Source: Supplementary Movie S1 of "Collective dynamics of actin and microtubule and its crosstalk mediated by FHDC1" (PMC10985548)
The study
The authors use live imaging of the cell cortex in rat tumour mast cells (RBL-2H3) to study the collective dynamics of the actin and microtubule networks and which proteins regulate them.

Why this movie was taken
It is part of the basic description, with no inhibitor or knockdown mentioned. One cell co-expresses FBP17-EGFP (cyan; an F-BAR protein and Cdc42 effector) and LifeAct-mRFPruby (magenta; F-actin marker). It is imaged by TIRF microscopy, which shows only the surface near the glass. Whether this cell was antigen-stimulated is not stated. Left to right: merge of the whole cell with a dotted yellow box; the boxed area enlarged as FBP17 alone and LifeAct alone (inverted greyscale, darker is brighter signal); enlarged merge. The FBP17 greyscale panel looks the same in the first and last frames, so it may be static; check it against the merges. One frame per 2 s, printed clock 0 to 300 s, played at 20x real time. Scale bars 10 µm.

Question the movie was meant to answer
How are FBP17 and F-actin distributed at the cortex over time, and how do the two signals relate in space and time?

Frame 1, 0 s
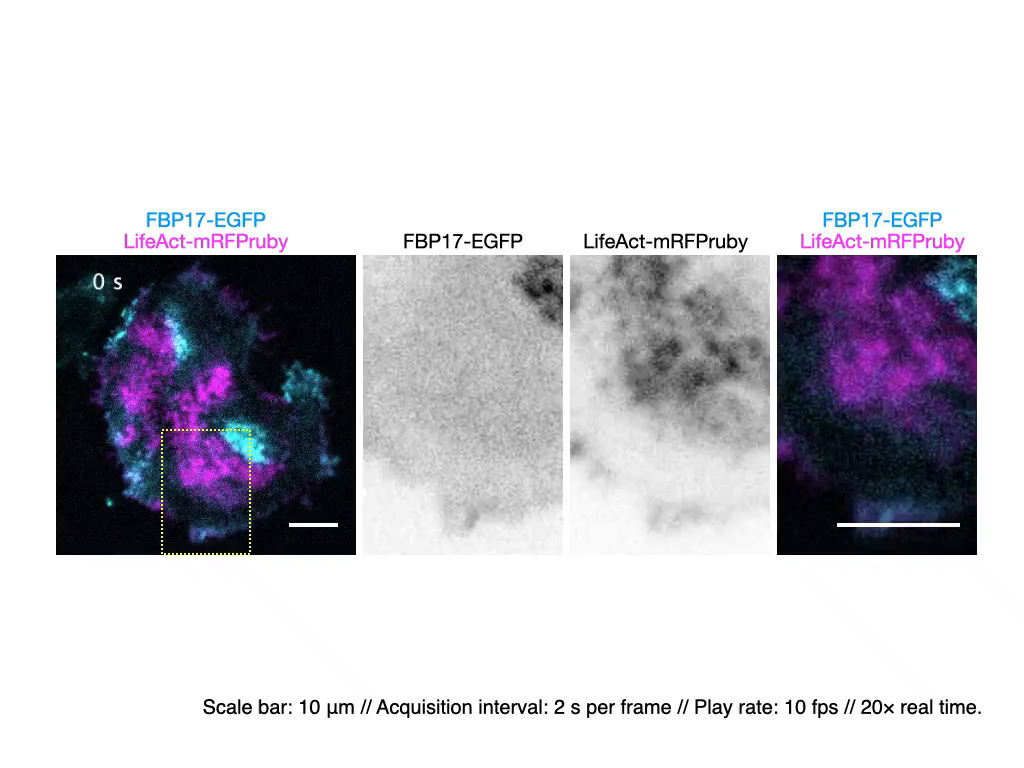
The cortex of this mast cell, a thin actin layer under the plasma membrane, is working as an excitable system, already divided into zones in different states. FBP17 binds and curves membrane through its F-BAR domain, and it links active Cdc42 to N-WASP, which drives Arp2/3 to nucleate branched actin. In other work on RBL-2H3 cells, these proteins form travelling cortical waves in which FBP17 recruitment leads and F-actin follows, probably with delayed inhibition that strips FBP17 off again. The movie tests whether the two signals keep such an order in space and time.

At this moment FBP17 is concentrated in a few dense patches, two in the cell's interior and others near its margin, while F-actin fills broad, clumpy territories beside them. The two are mostly complementary: in the enlarged region, F-actin is rich where FBP17 is only at its diffuse background level, and the strong FBP17 patch sits at the edge of the actin territory. That fits neighbouring membrane being at different phases of a cycle, but one frame cannot show direction or order, and stable separate domains would look the same. At the cell's lower margin, both signals overlap weakly in a small protrusion, probably a ruffle or lamellipodium.

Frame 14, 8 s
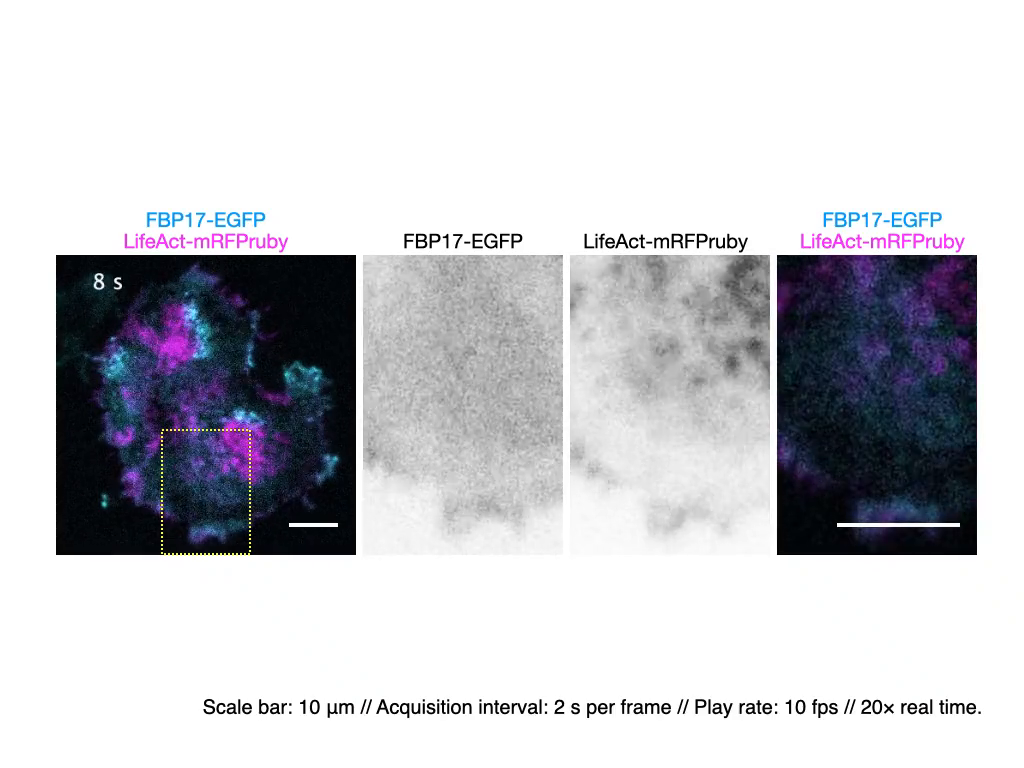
The cortical zones are phases of a travelling wave, with FBP17 recruitment leading and F-actin following, so the stable-domain alternative now looks unlikely. The FBP17 patch beside the boxed region loses its near side first and leaves the box between 4 and 6 s. By 8 s only a small remnant lies farther inward, and dense F-actin fills much of the membrane FBP17 had occupied. The upper interior pair advances the same way, FBP17 in front and F-actin moving in behind, over a few micrometres.

Behind the front, the boxed F-actin fades over the same 8 s. Its clumps mostly dim in place rather than slide away, which favours filament disassembly, probably as Arp2/3 nucleation stops, over flow of an intact network. Bleaching cannot explain this, because F-actin rises next door, and the retained diffuse FBP17 signal argues against membrane lifting off the glass. What removes FBP17 is not shown; delayed inhibition remains a guess.

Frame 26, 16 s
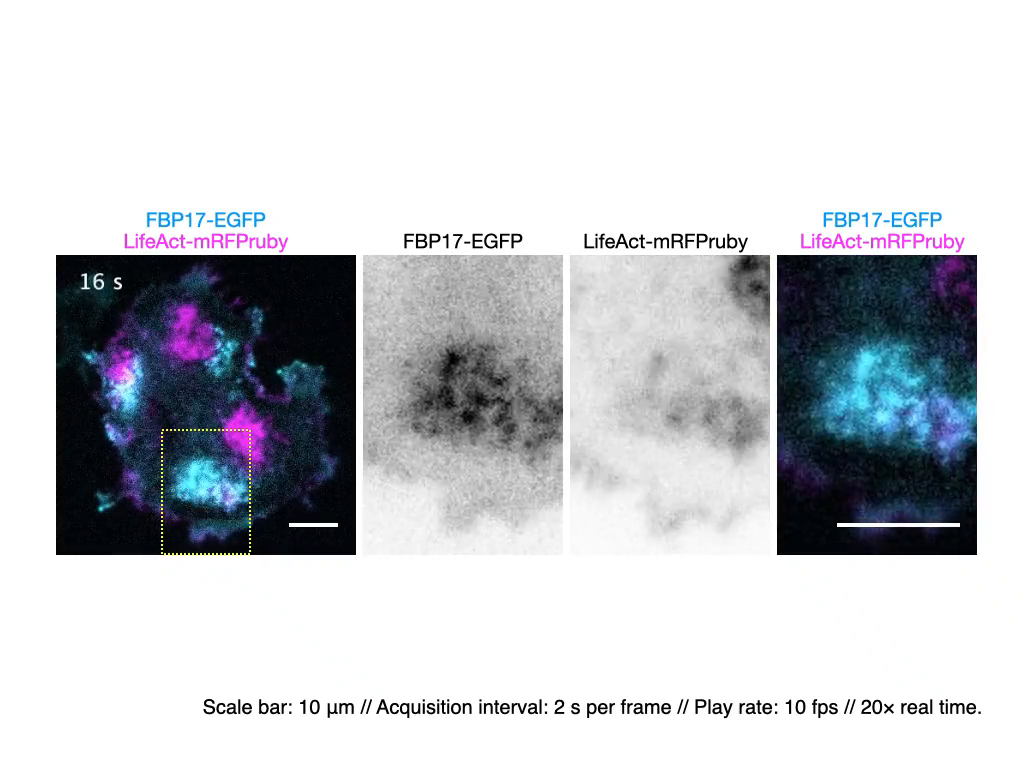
The boxed cortex fires a new cycle, this time with its onset visible: FBP17 is recruited first and F-actin assembles behind it. FBP17 rises faintly at about 10 s on the outer right side of the box, well away from the dense F-actin at the inner corner, is clear by 12 s, then spreads across a patch roughly 13 µm wide and 10 µm deep by 16 s. F-actin is evident at the starting end by 14 s, but remains sparse in the newest FBP17 territory, so its first trace is a few seconds late. Membrane simply nearing the glass should have raised both signals together.

The FBP17-rich area grows from about 20 to 90 µm² between 12 and 16 s, its front crossing the box at roughly 2 µm/s, while puncta also intensify in place. That suggests successive recruitment from the cytosol, probably through Cdc42 and membrane curvature, rather than one patch sliding. The new zone partly occupies cortex whose older F-actin has just faded and spares the adjacent dense F-actin, consistent with recovery from a refractory state. At the left margin, F-actin likewise builds within an FBP17-rich zone. The FBP17 panel is live, though it switches images slightly ahead of the merge, so the order is read from the merge.

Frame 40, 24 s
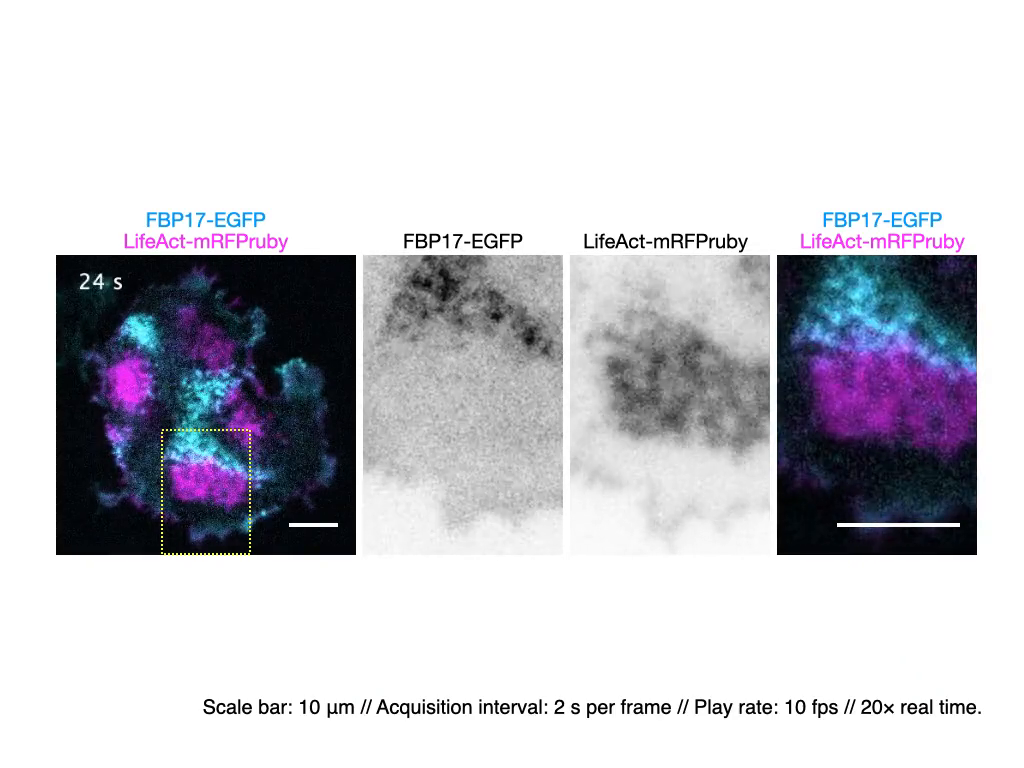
The cortical wave now sweeps from the boxed region toward the cell centre, and the two proteins separate because FBP17 leaves each patch of membrane before F-actin peaks. The trailing FBP17 edge clears about 8 µm in 8 s, while the F-actin zone keeps its outer boundary, extends inward and continues to thicken. FBP17 therefore stays only about 6–8 s at a site, whereas F-actin is still accumulating there seconds later, so already activated N-WASP and Arp2/3 probably keep nucleating after FBP17 departs. F-actin rising as FBP17 falls fits actin-linked negative feedback, but a separate inhibitor could give the same timing.

The front narrows into an oblique band beside the older F-actin at the box's inner corner, which is itself disassembling. This supports a refractory state steering the wave. At the left margin, F-actin fills FBP17's former zone as FBP17 appears farther along the edge, and another FBP17 patch grows in the cell centre, so the sequence repeats at several sites.

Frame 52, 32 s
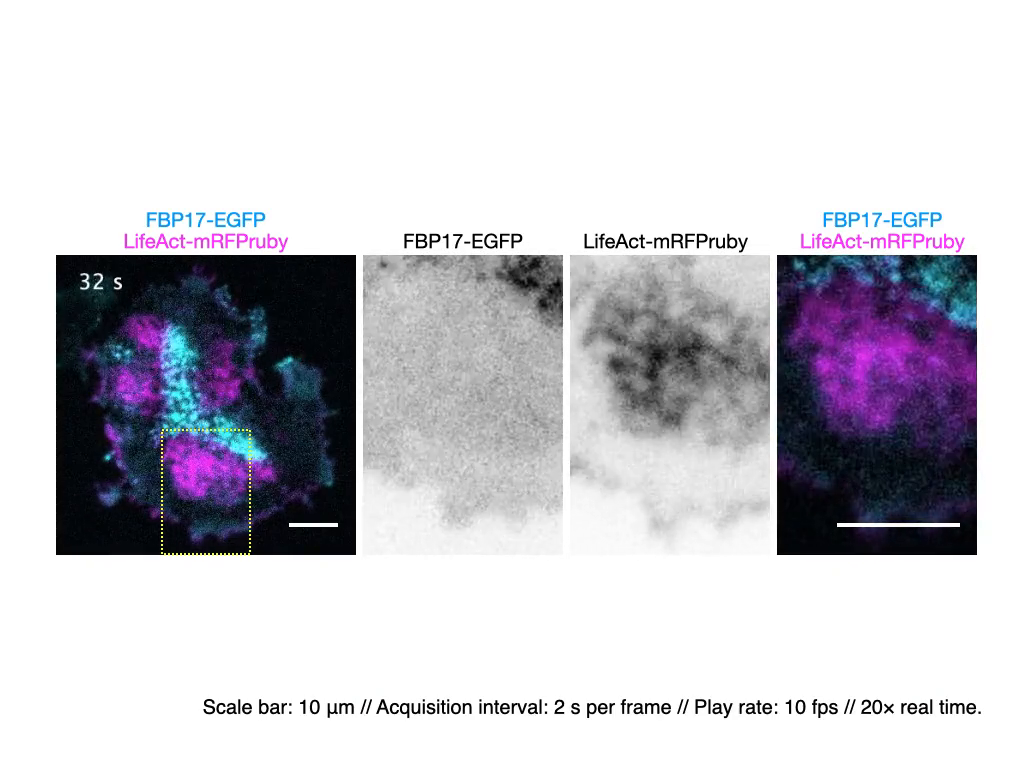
The cortex is now linking its separate FBP17 fronts into one wave system: the zone from the upper left margin moves inward by about 7 µm, roughly 1 µm/s, and joins the central and boxed zones in a continuous band between F-actin territories. F-actin fills the margin that FBP17 has just vacated, repeating the earlier order. Coupling through neighbouring membrane probably joins the zones, though simultaneous local recruitment could contribute.

In the box, FBP17 survives mainly at the inner corner, where it recruits densely onto cortex whose older F-actin has faded over these seconds. That is the clearest support yet for recovery before re-firing. The band still borders, rather than enters, the F-actin territory on its other side.

The boxed F-actin extends inward and stays dense centrally, but its outer side, especially on the right, is thinning. Disassembly therefore seems to begin well after FBP17 leaves, giving F-actin a longer residence and a broad trailing zone.

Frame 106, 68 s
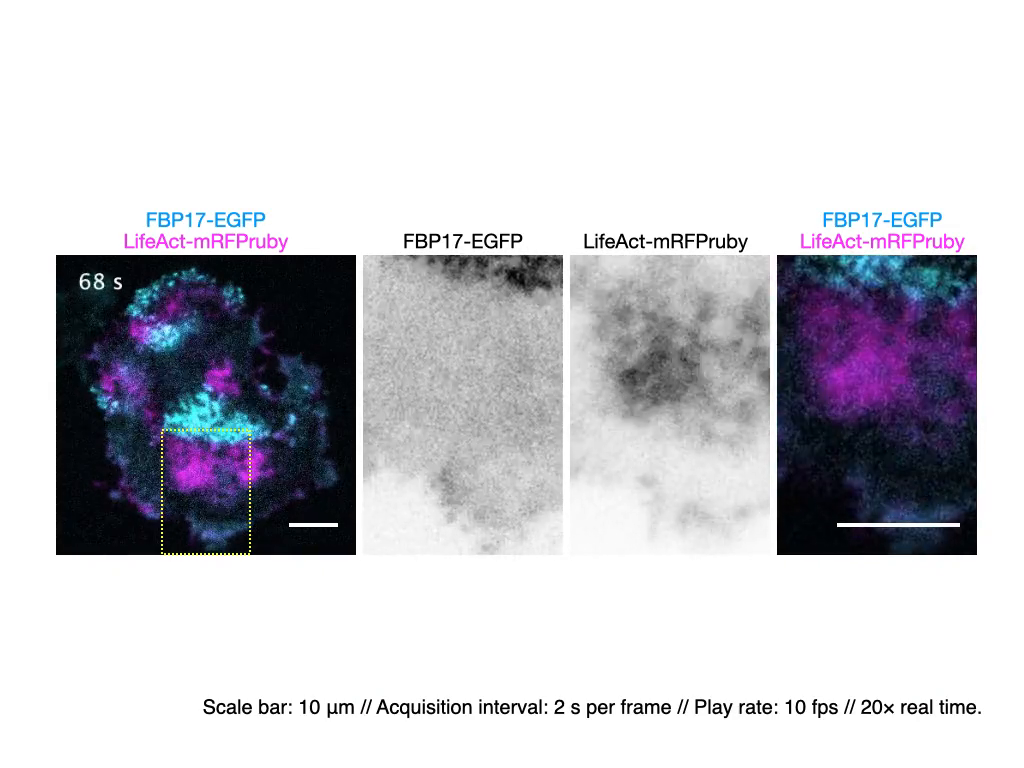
The boxed cortex completes a cycle and fires again, showing that the system resets on its own. F-actin dims through 38 s and is nearly gone from mid-box by 44 s, when FBP17 appears in one small patch on the outer right side, the cortex that had thinned first. With the previous onset at 10–12 s, the repeat time here is roughly 32–34 s, though two firings do not establish a fixed rhythm. Recovery probably requires disassembly of old F-actin or decay of an inhibitor tied to it.

FBP17 spreads across the box within about 6 s, while F-actin is already building at the starting end by 50 s. The band then moves inward more slowly, about 0.6 µm/s, into cortex whose older F-actin is still clearing, so incomplete recovery may slow it. F-actin fills in behind, and by 68 s FBP17 has almost left the box. The former FBP17 band in the cell centre likewise became F-actin-rich by 44 s, and the upper margin fires later, so regions cycle out of phase.

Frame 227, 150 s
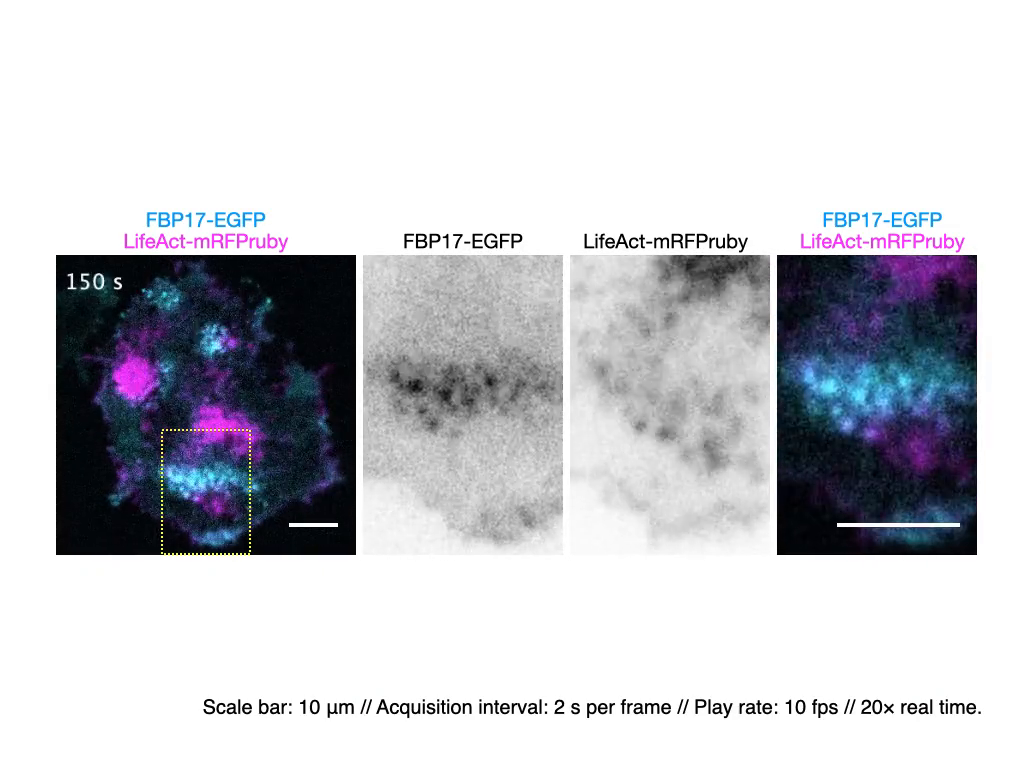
The cortex is still cycling at 150 s with FBP17 leading F-actin, so this is a sustained oscillation rather than a short burst. Between 68 and 76 s the boxed front and one from the upper margin run together in the cell centre. Their joined FBP17 zone then vanishes by about 84 s instead of passing through, and F-actin covers both approach paths. That is mutual annihilation, as expected if each front runs into the other's refractory wake.

The boxed cortex fires three times in this interval, filling mid-box at about 86, 124 and 152 s, the last still rising at 150 s. At 116 s, for example, it is quiet, with sparse F-actin except at its inner right corner; FBP17 appears by 118–120 s, travels inward at about 0.9 µm/s and leaves the box almost entirely by 136–140 s. F-actin builds behind it, stays dense to about 140 s and fades by 146 s.

FBP17 begins the third firing nearer the cell edge, faintly by 140 s, and forms a band by 150 s with new F-actin rising behind it. Successive repeats are roughly 32, 38 and 28 s, and the start site has shifted. Both argue against a fixed pacemaker and favour local recovery, probably of Cdc42 activation or FBP17 recruitment. FBP17 returns where local F-actin has fallen to about a tenth of its peak, even while dense F-actin persists farther inward. At the left margin, dense F-actin likewise replaces a recent FBP17 patch.

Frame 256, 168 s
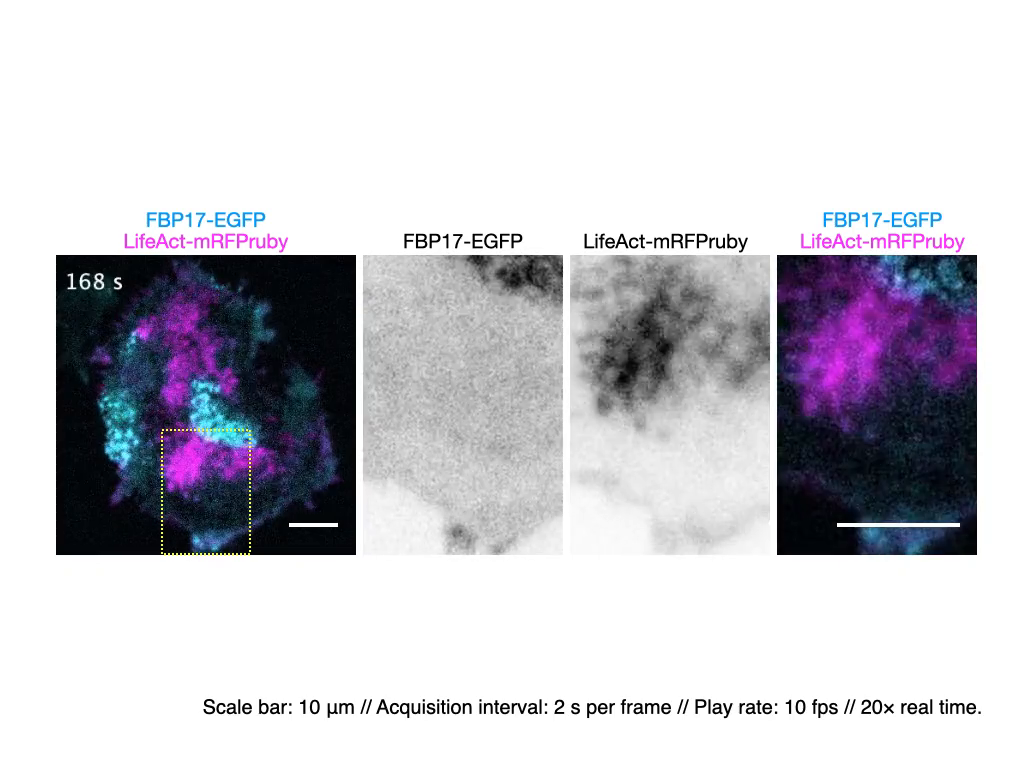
The cortex drives two FBP17 waves toward each other, and they meet on membrane that has just shed its F-actin. The boxed front keeps moving inward at about 0.7 µm/s and by 168 s survives only at the box's inner right corner. A second FBP17 zone lights up as a long column in the upper cell by 154–156 s, shifts toward the centre and joins the boxed front between about 162 and 168 s. Their junction held dense F-actin at 150 s, so this cortex became excitable again within 18 s. F-actin already lies behind both fronts, but whether they annihilate, as the earlier pair did, is not yet visible.

Behind the boxed front, F-actin becomes densest where FBP17 puncta had been strongest, about 8–12 s earlier, suggesting that FBP17 recruitment helps set how much actin is nucleated, probably through N-WASP and Arp2/3; closer contact with the glass could also raise both signals. F-actin nearest the wave's start meanwhile disassembles. At the left margin, the dense F-actin patch also fades as FBP17 recruits beside it.

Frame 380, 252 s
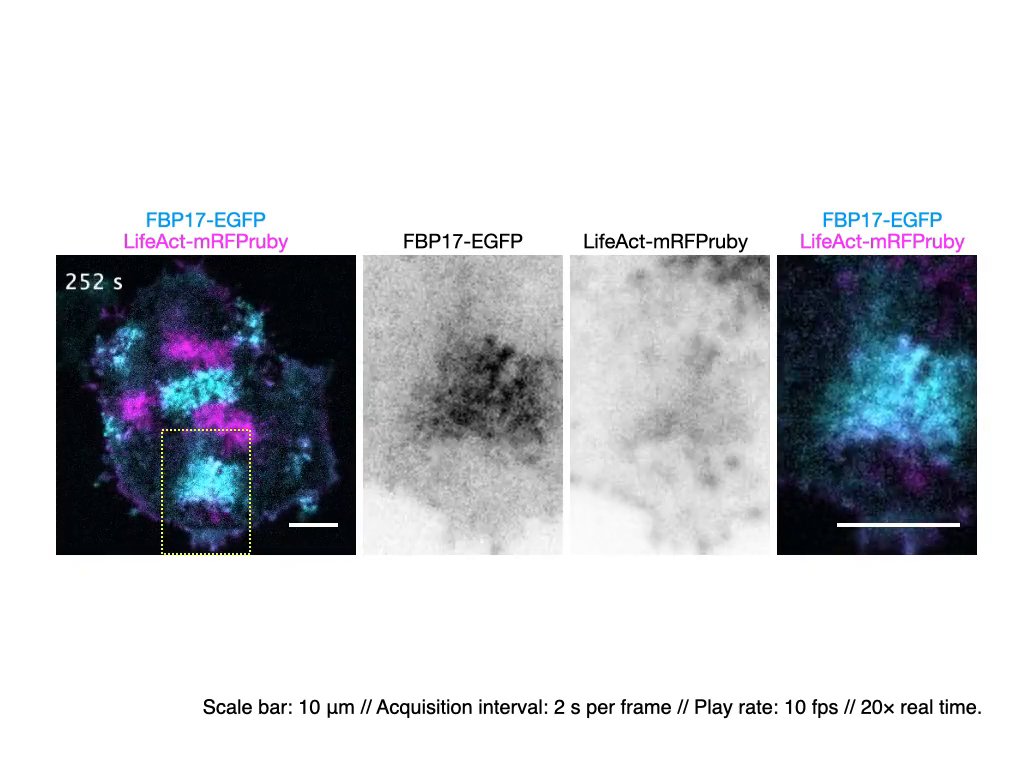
The cortex is still cycling after more than four minutes, with little loss of FBP17 amplitude, so the oscillation is sustained. The two fronts that had joined above the box do annihilate: their FBP17 shrinks from about 172 s and is gone by 182 s, and F-actin closes over the junction. A larger FBP17 band, joined from the box and the upper cell at about 202 s, disappears the same way by 214 s. Fronts that meet therefore end there, as mutually refractory wakes predict.

FBP17 fills mid-box at about 184, 220 and 254 s, the last already dense at 252 s. Repeats of roughly 32–36 s here, within a range of about 28–38 s so far, fit re-firing on local recovery rather than on a clock.

FBP17 recruits in two modes. The firing near 184 s is a narrow front that creeps inward at only about 0.6 µm/s. At 252 s, by contrast, FBP17 goes from a faint haze at 248 s to a dense patch 10–12 µm across, so well-recovered cortex probably activates almost together. Nearly synchronous local clocks would look the same, without neighbour-to-neighbour triggering. In the 220 s cycle F-actin peaked at about 226–230 s, then disassembled in roughly the order of firing, lasting longest on the inner left, where FBP17 had left late.

FBP17 and F-actin now alternate in bands from the box to the upper cell, showing neighbouring zones out of phase.

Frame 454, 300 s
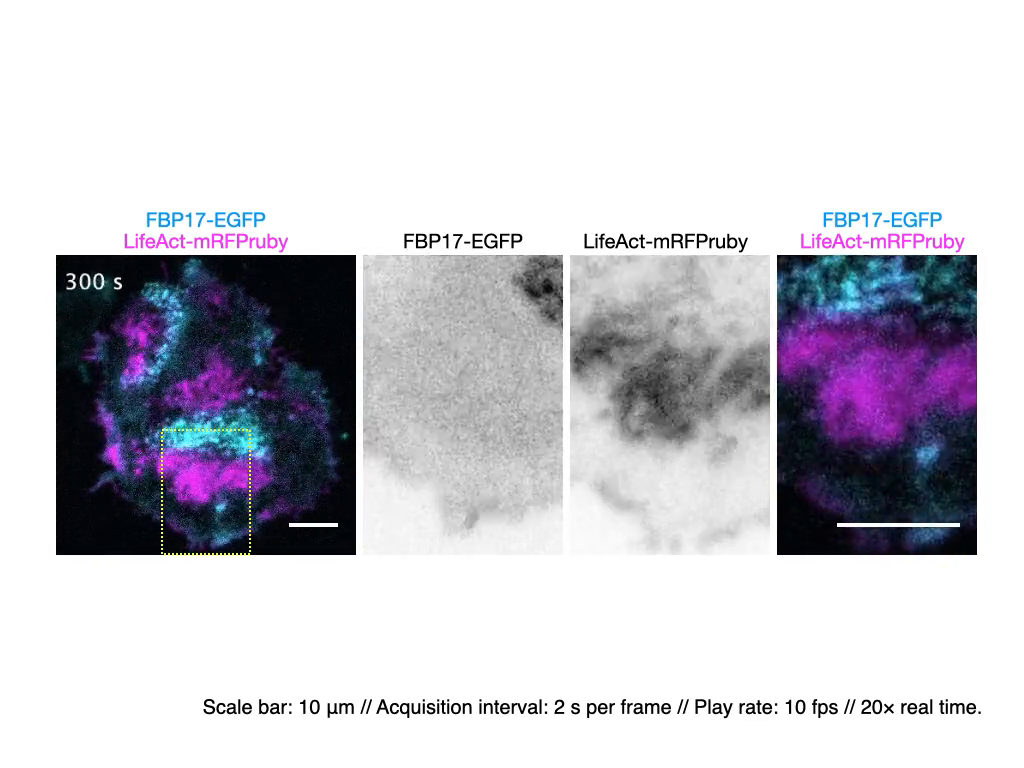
The cortex completes the cycle that began at 252 s and starts another from a small seed. FBP17 shifts to the inner left of the box by 258 s and leaves by 266 s, while F-actin fills its path. As that F-actin clears, lasting longest on the inner left, FBP17 and then F-actin build in a small patch at the outer right by 280 s. At 284 s FBP17 recruits beside that patch, and by 288 s it fills mid-box, about 34–36 s after the last firing. The seed probably triggers neighbouring membrane that has recovered.

FBP17 then moves inward at about 1 µm/s, and F-actin is dense at its former site within 4–8 s. A second FBP17 zone moves outward from the cell centre and converges with it, and by 300 s they form one band with F-actin on both sides. Three earlier pairs vanished after joining in this way, so these fronts should annihilate too, but the movie ends first. At the upper left, FBP17 arcs around an F-actin patch, as an outward-spreading wave would. Near the cell edge a new FBP17 spot has appeared outside the boxed F-actin, possibly another seed.

The last FBP17 panel contradicts its merge and repeats the first frame, so I rely on the merge there.

